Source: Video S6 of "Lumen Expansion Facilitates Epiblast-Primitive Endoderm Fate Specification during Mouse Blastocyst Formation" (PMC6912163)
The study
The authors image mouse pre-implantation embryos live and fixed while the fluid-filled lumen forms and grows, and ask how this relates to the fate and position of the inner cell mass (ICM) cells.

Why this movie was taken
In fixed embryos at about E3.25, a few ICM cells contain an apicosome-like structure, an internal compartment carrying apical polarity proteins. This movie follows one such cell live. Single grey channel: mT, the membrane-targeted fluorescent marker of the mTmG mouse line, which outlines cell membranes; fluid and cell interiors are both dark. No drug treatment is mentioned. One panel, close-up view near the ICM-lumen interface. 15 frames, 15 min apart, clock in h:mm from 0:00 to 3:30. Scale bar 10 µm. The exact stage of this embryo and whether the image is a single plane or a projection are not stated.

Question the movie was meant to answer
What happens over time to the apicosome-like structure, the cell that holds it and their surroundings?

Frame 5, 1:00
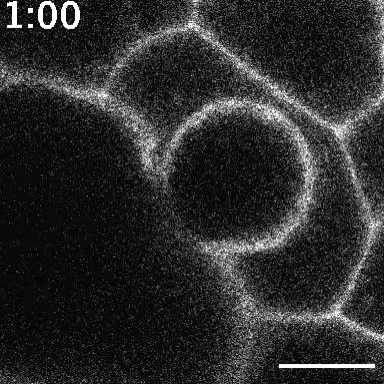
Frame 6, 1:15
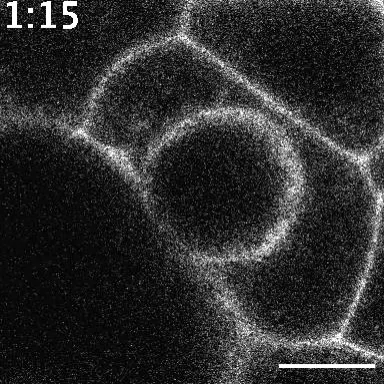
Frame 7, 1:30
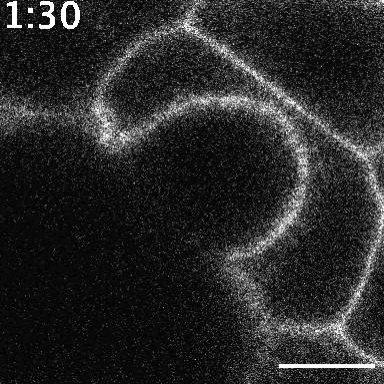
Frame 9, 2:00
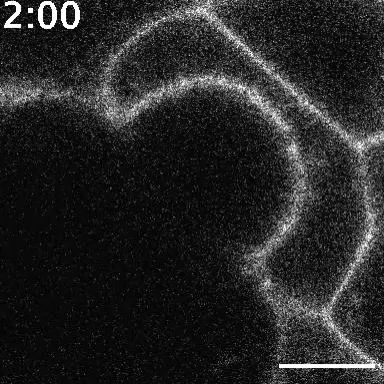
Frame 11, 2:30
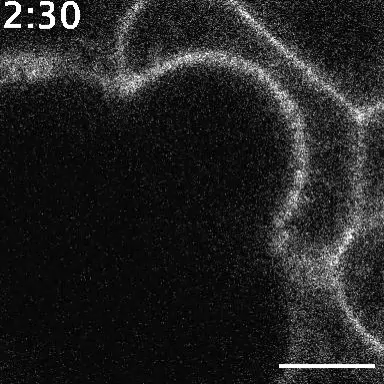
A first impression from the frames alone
The host's original lumen-facing shoulders disappear, so the former compartment wall becomes nearly its whole lumen-facing surface. Seen: at 1:00 a shoulder of roughly 7-9 µm lies between the compartment's edge and the neighbour junction on each side. Both are shorter at 1:45 (very short at the upper lip, about 5 µm at the lower), and by 2:45 the upper lip sits at its junction and the lower shoulder is only a few micrometres. The former wall stays bright. My notes described unfolding and gain of surface but missed this loss. Inference: the host may exchange one lumen-facing domain for another, by retrieving the old membrane, moving it into lateral contacts or zipping the junctions up to the lips. If the wall is apical, this could polarise a cell quickly.

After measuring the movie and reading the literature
Opened compartment takes over the cell's lumen face
In one mouse embryo cell, seen in one optical view, a large internal compartment opened into the fluid cavity and the flat cell surface beside its mouth shrank about five-fold over two hours, leaving the former compartment wall as most of the visible cavity-facing surface; where the lost surface went is not known.

The decisive tests could not be run: there are no separate labels for the two membranes, no 3D data and no polarity or junction marker in this movie. What follows rests on one cell and one opening event.

An inner-cell-mass cell holding a large membrane-bound compartment meets the growing blastocyst cavity, and the compartment opens into it. The first reader noticed that the flat lumen-facing membrane beside the mouth shrinks until the former compartment wall is nearly the whole lumen face.

The pixels confirm this in the imaged view for both shoulders. Their summed length is 19.3 µm at 1:00, 9.3 at 1:45, 5.5 at 2:45 and 3.6 at 3:15. The former wall shortens less, from 40.7 to 32.5 µm, so its share rises from 68 to 90%. Placing the lips at the strongest bend gives the same decline. In the last frame the trend reverses: shoulders total about 7 µm and the wall only 23 µm, a 76% share, with the wall blurred. "Disappear" is therefore too strong.

How the shoulders go is partly resolved. The distance between the two neighbour junctions stays at 27.9 ± 0.8 µm while the mouth widens from 9.6 to 23.6 µm. The lips move out towards the junctions; zipping of junctions to the lips is not supported. Lateral contacts do not take up the loss in plane, although the upper contact gains 2.5 µm while its shoulder loses 7.6. Treated as a spherical cap, the cup stays at 700-900 µm2 while the shoulder ring falls from about 567 to 143 µm2. That suggests net loss of exposed shoulder membrane, but it assumes symmetry, and a lip is a bend, not a marked boundary. Mixing with general retrieval would look the same.

Focal drift alone fails, because the final mouth is wider than any section through the original sphere. Tilt may exaggerate loss on the lower side, where membranes are oblique.

The source paper reports release over 2-3 h and polarised subsections of the lumen face in 30 of 92 fixed embryos. Figure 2E shows a small polarised patch beside pERM-poor membrane, so takeover of the whole face is not general. No shoulder measurement was found, and none of four other movies shows an opening.

The nearest known case is the Drosophila enteroblast, whose pre-assembled apical compartment becomes its apical surface. What may be new is the loss of an older lumen-facing surface within a constant junction span. Exchange of domains and rapid polarisation remain untested.

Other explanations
1. Shoulder membrane mixes into the cup while membrane is retrieved generally. For: the wall arc also falls (20% by 3:15, 43% by 3:30), and brightness does not separate the membranes. Against: shoulders fall far more (81% by 3:15), though this does not exclude mixing. About 40%.
2. Junctions zip inward to the lips. For: the host's lower lateral contact is gone by 2:45, so neighbours rearrange. Against: junction chord is constant. Below 10% as main cause; junction sliding relative to membrane is not testable.
3. Shoulder moves into lateral contacts. For: the upper contact is 12.7, 16.0, 13.3, 14.6, 15.2 µm (frames 5-9), a net gain of 2.5 µm while the upper shoulder loses 7.6. Against: shoulder plus contact still falls, 23.5 to 18.4 µm above (frames 5-9) and 18.6 to 7.5 µm below (frames 5-11). Partial contribution above is possible; about 15% as main route.
4. Focal-plane change or tilt. For: one view, oblique lower membranes, changing lower neighbour, cytoplasm area 270-383 µm2, reversal at frame 15. Against: the final mouth (23.6 µm) is wider than any section of the original 8 µm-radius sphere. Sole cause below 15%; contributor likely on the lower side.
5. Trivial geometry: a mouth widening in a fixed span must shorten its shoulders. This describes the same event as the best account and needs no polarity exchange.

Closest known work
Nearest: PMC9545526 (opened, passages). Drosophila enteroblasts build a pre-assembled apical compartment that becomes the apical domain once it opens to the gut lumen. Same: a pre-built surface becomes the lumen face. Differs: that compartment lies between cells under a septate junction, so no older lumen-facing membrane of the same cell is displaced. Left as new: the loss of the older lumen-facing shoulders within a constant junction span, in 1 cell.
PMC6912163 (source, opened): same event and movie; reports release and polarised subsections; no shoulder loss found.
PMC13547361 (opened, passages): MDCK vacuolar apical compartments fuse with lateral membrane, with junction proteins in a ring around the site. Same: bulk delivery of apical surface. Differs: fusion at a cell contact.
PMC10501449 (opened, passages): large fly secretory vesicles crumple without integrating, or fully collapse and integrate when the pore is not stabilised. This movie looks like integration, over hours.
PMC11906357 (opened, passages): PrE cells carry aPKC on contact-free membrane; no apicosome passage found.
PMC5716285 (hPSC apicosome): could not be opened.

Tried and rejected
- Brightness as a label for wall versus shoulder: peak values overlap and the lower shoulder is oblique, so it cannot test exchange.
- Hand placement of lips as the cause: strongest-bend placement gives the same decline.
- Focus drift as sole cause: rejected on mouth width and cup radius.
- Junction zipping: not supported by the constant chord.
- Transfer to lateral contacts: does not balance in plane, though the upper contact gains 2.5 µm.
- Host cytoplasm area as a drift check: only frames 5-9, 270-383 µm2; inconclusive.
- Ten title/abstract searches found no report of shoulder loss after apicosome opening; a limited search.

